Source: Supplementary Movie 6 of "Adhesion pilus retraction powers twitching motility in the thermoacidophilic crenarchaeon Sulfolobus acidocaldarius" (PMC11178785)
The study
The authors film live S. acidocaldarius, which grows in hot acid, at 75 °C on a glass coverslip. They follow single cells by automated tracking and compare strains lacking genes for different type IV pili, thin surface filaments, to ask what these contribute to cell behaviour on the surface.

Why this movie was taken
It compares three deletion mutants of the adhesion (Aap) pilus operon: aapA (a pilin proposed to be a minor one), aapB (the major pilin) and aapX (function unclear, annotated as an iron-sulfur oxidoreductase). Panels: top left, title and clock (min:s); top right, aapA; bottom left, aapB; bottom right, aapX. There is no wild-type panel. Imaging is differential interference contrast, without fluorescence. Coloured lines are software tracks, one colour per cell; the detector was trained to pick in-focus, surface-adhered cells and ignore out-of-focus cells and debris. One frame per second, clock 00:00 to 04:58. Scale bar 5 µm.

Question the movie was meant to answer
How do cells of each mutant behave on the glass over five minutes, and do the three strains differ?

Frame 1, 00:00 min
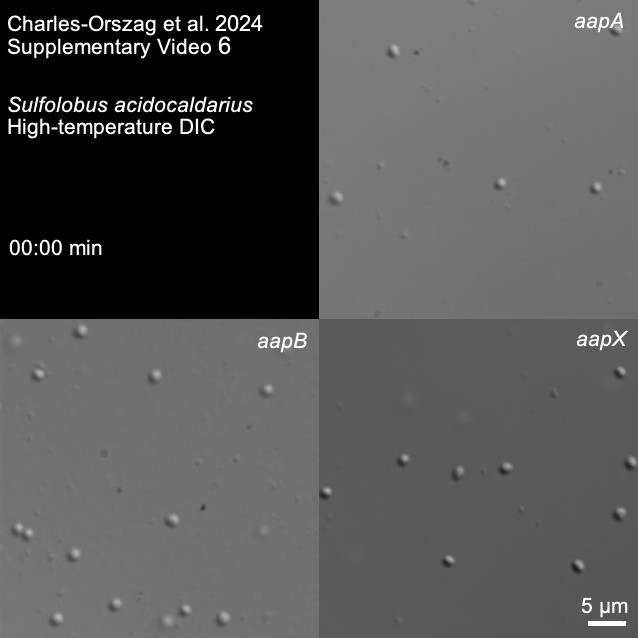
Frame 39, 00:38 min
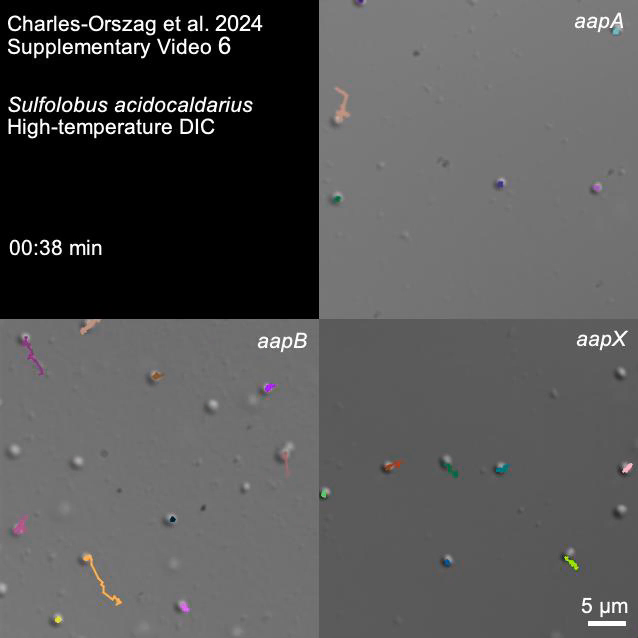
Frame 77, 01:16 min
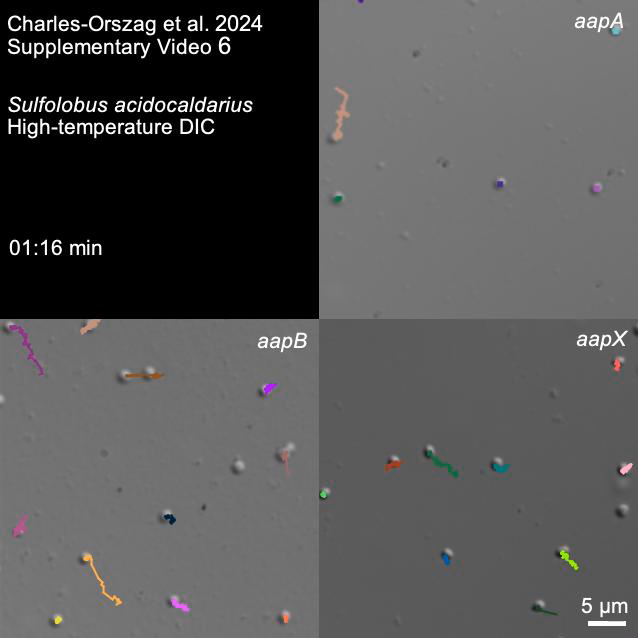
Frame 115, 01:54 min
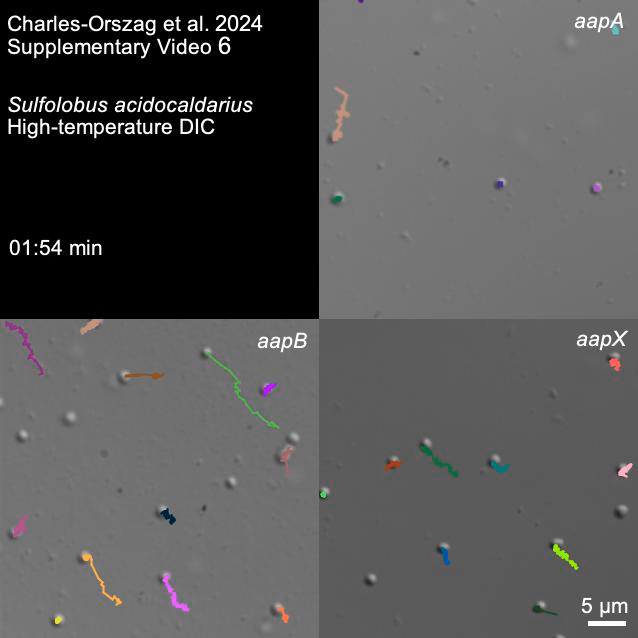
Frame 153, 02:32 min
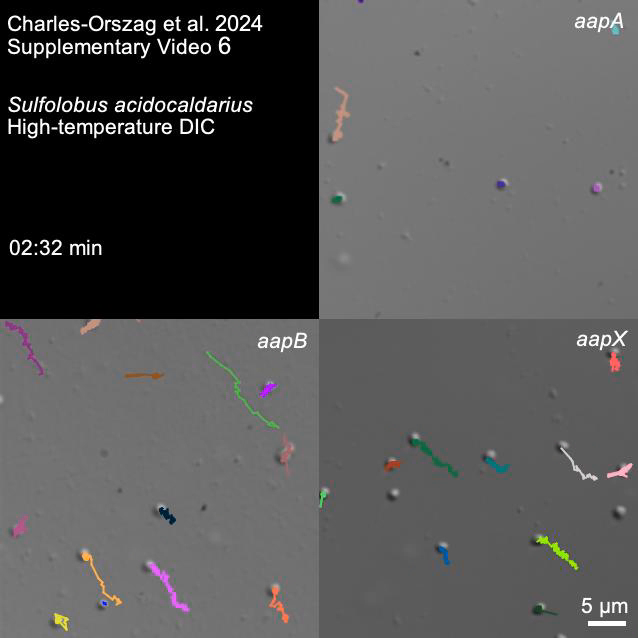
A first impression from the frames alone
Held cells seem to jitter across the shared drift direction and then slip along it in steps, the pattern expected of a tethered cell swinging in flow. Seen: many aapB and aapX tracks are clusters of jitter joined by short straight advances, giving a staircase or sawtooth. One aapB cell that barely travels leaves a track elongated by roughly 2 µm, lying across the heading its neighbours run along. The central aapB cell and an aapX creeper also show sideways teeth. Established: a particle held by a flexible tether in flow is pulled taut along the flow but can still swing sideways. Inference: these mutants may hang on one or a few long, non-Aap tethers (threads, Ups pili or archaella), whose length could be read from the swing. The DIC shear axis runs roughly the same way as the elongation, so centroid error could mimic it. The inner aapA cells keep compact tracks, which argues against a purely optical cause.

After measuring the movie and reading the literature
Some loosely held archaea swing like moored boats
In 3 of 13 heat-loving archaea without adhesion pili whose paths could be tested, a cell held on glass swings sideways along an arc that bulges downstream, as if moored by a short anchor, while neighbours creep downstream in sudden slips.

Not tested first: the files offer no rotated sample, dead cells, altered flow or tether mutants, so the anchor and its identity remain inference.

S. acidocaldarius without Aap pili holds poorly to glass, and the source paper says some aapB and aapX cells detach and roll off in convection. The first reader asked whether held cells swing across that flow.

I re-tracked cells from the DIC image with the overlay masked. The swing is real: the aapB cell beside the green run moves bodily, SD 0.33 by 0.09 µm, where stationary aapA cells show under 0.02 µm. Over 17 cells the axes cluster near 44° (p about 0.005), but only 10 lie within 20° of the flow normal, and windows in which cells move show no shared axis. The named central 'staircase' cell does not swing.

The DIC shear axis (47-50°) nearly coincides with the flow normal, so axis proves little. Curvature is the better test. In 3 of 13 cells (two aapB, one aapX) the swing is an arc bulging downstream, beyond straight synthetic swings under the same masks. In one of these, purple, the arc fades after the first third. One cell, violet, bends significantly the other way; the rest are flat, mixed, inside the null or lack a matching null. Windows were picked by hand. In movie 1 one aapF cell swings nearly across the shear axis and another weakly near it, so optics cannot force strong swings but may cause weak ones.

Creep is clearer. All 7 creepers head 117-143°, with half their travel in 3-12% of the time. Jumps over 0.5 µm number 24 forward and none backward, from 5 of the 7. Free objects in aapB move 14 µm/s at 127° in both halves; in aapX and aapA the estimate is not stable between halves.

Inference: arc radii of 0.6-1.4 µm leave only a short link beyond the cell's own radius, so a long thread is not required. A rough force of 0.05-0.12 pN is of the order of Stokes drag, without wall correction. Thread, Ups pilus, archaellum or plain stickiness cannot be told apart.

The paper already reports loose attachment, convection, aligned tracks and 'tethered' subdiffusive cells, and suggests archaella or threads. The nearest outside paper I opened, PMC5491521, shows bacteria vibrating on re-attaching tethers without flow. What is left as new is small: the arc in three cells and the one-way slip statistics. I put the moored-cell reading at 55% for those three and 25% for the strains in general.

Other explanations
DIC centroid or focus error along the shear axis: explains weak elongation (ratio up to about 1.7) and the shared 44° axis; aapF cell 1 is elongated at 30° with shear 46°. Against it as sole cause: excursions over 1 µm, the arcs, and an aapF cell swinging at 153° (ratio 3.5). About 15% for the three arc cells, about 45% for weak swingers.
Two contacts or an uneven anchor patch (rocking, no flow needed): fits off-axis cells, violet and the aapF cell; arc direction would then be chance in three cells. About 25% for the three, likely for others.
Active pilus or archaellum motion: slips are one-way downstream, unlike the multidirectional wild-type tracks. Under 5%.
Stage drift: stationary aapA cells move only 0.2-0.5 µm rightward in 5 min. Excluded for swing and creep in that panel; fixed debris in the other panels was not tracked.
Overlay artefact: excluded as sole source of elongation (13 and the overlay-free aapX cell). For arcs, nulls were run only under pink, purple and aapX red masks.
Slips: the steady null shuffles noise and loses its time correlation, so correlated jitter could add some apparent burstiness.

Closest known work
PMC11178785 (opened, source) is nearest: same cells, flow-driven detachment along the flow, and 'tethered' states. Left as new: cross-flow arc in 3 of 13 cells and burst statistics of the creep in 7 cells.
PMC5491521 (opened, passages): bacteria on glass vibrate through multiple tethers that detach and re-attach; nanoscopic, with flow arrested, so no flow-aligned arc.
PMC8383144 (opened, passages): 75 °C imaging of S. acidocaldarius; possible convection, saltatory surface motion.
PMC3683016 (opened, search words had no match; abstract only): E. coli type I pili extend and contract in flow.
PMC4256016, PMC4928115 (abstracts only): yielding tethers in flow; neutrophil microjump when a tether breaks, nearest to the slips.
PMC9715654 (abstract only): thread filament, a candidate tether. Tethered-bead and DNA flow-stretching papers (abstracts only) cover the physics.

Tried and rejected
Linking free objects frame to frame gave an unclear flow; replaced by lag-1 correlation. Whole-track curvature mixed drift with swing; replaced by sub-windows. Tracking failed for the aapA slider, aapB orange and one aapF cell. Movie 8 solfataricus 'large jitter' had ratios 19-34, a tracking failure. aapF flow (194°) rests on 0.3% of pixels; not used. A check returned nothing; rerun as checks. Swing of the navy staircase cell: not confirmed. Earlier draft called the overlay-biased SD an upper figure; a check shows bias both ways, so this is withdrawn.

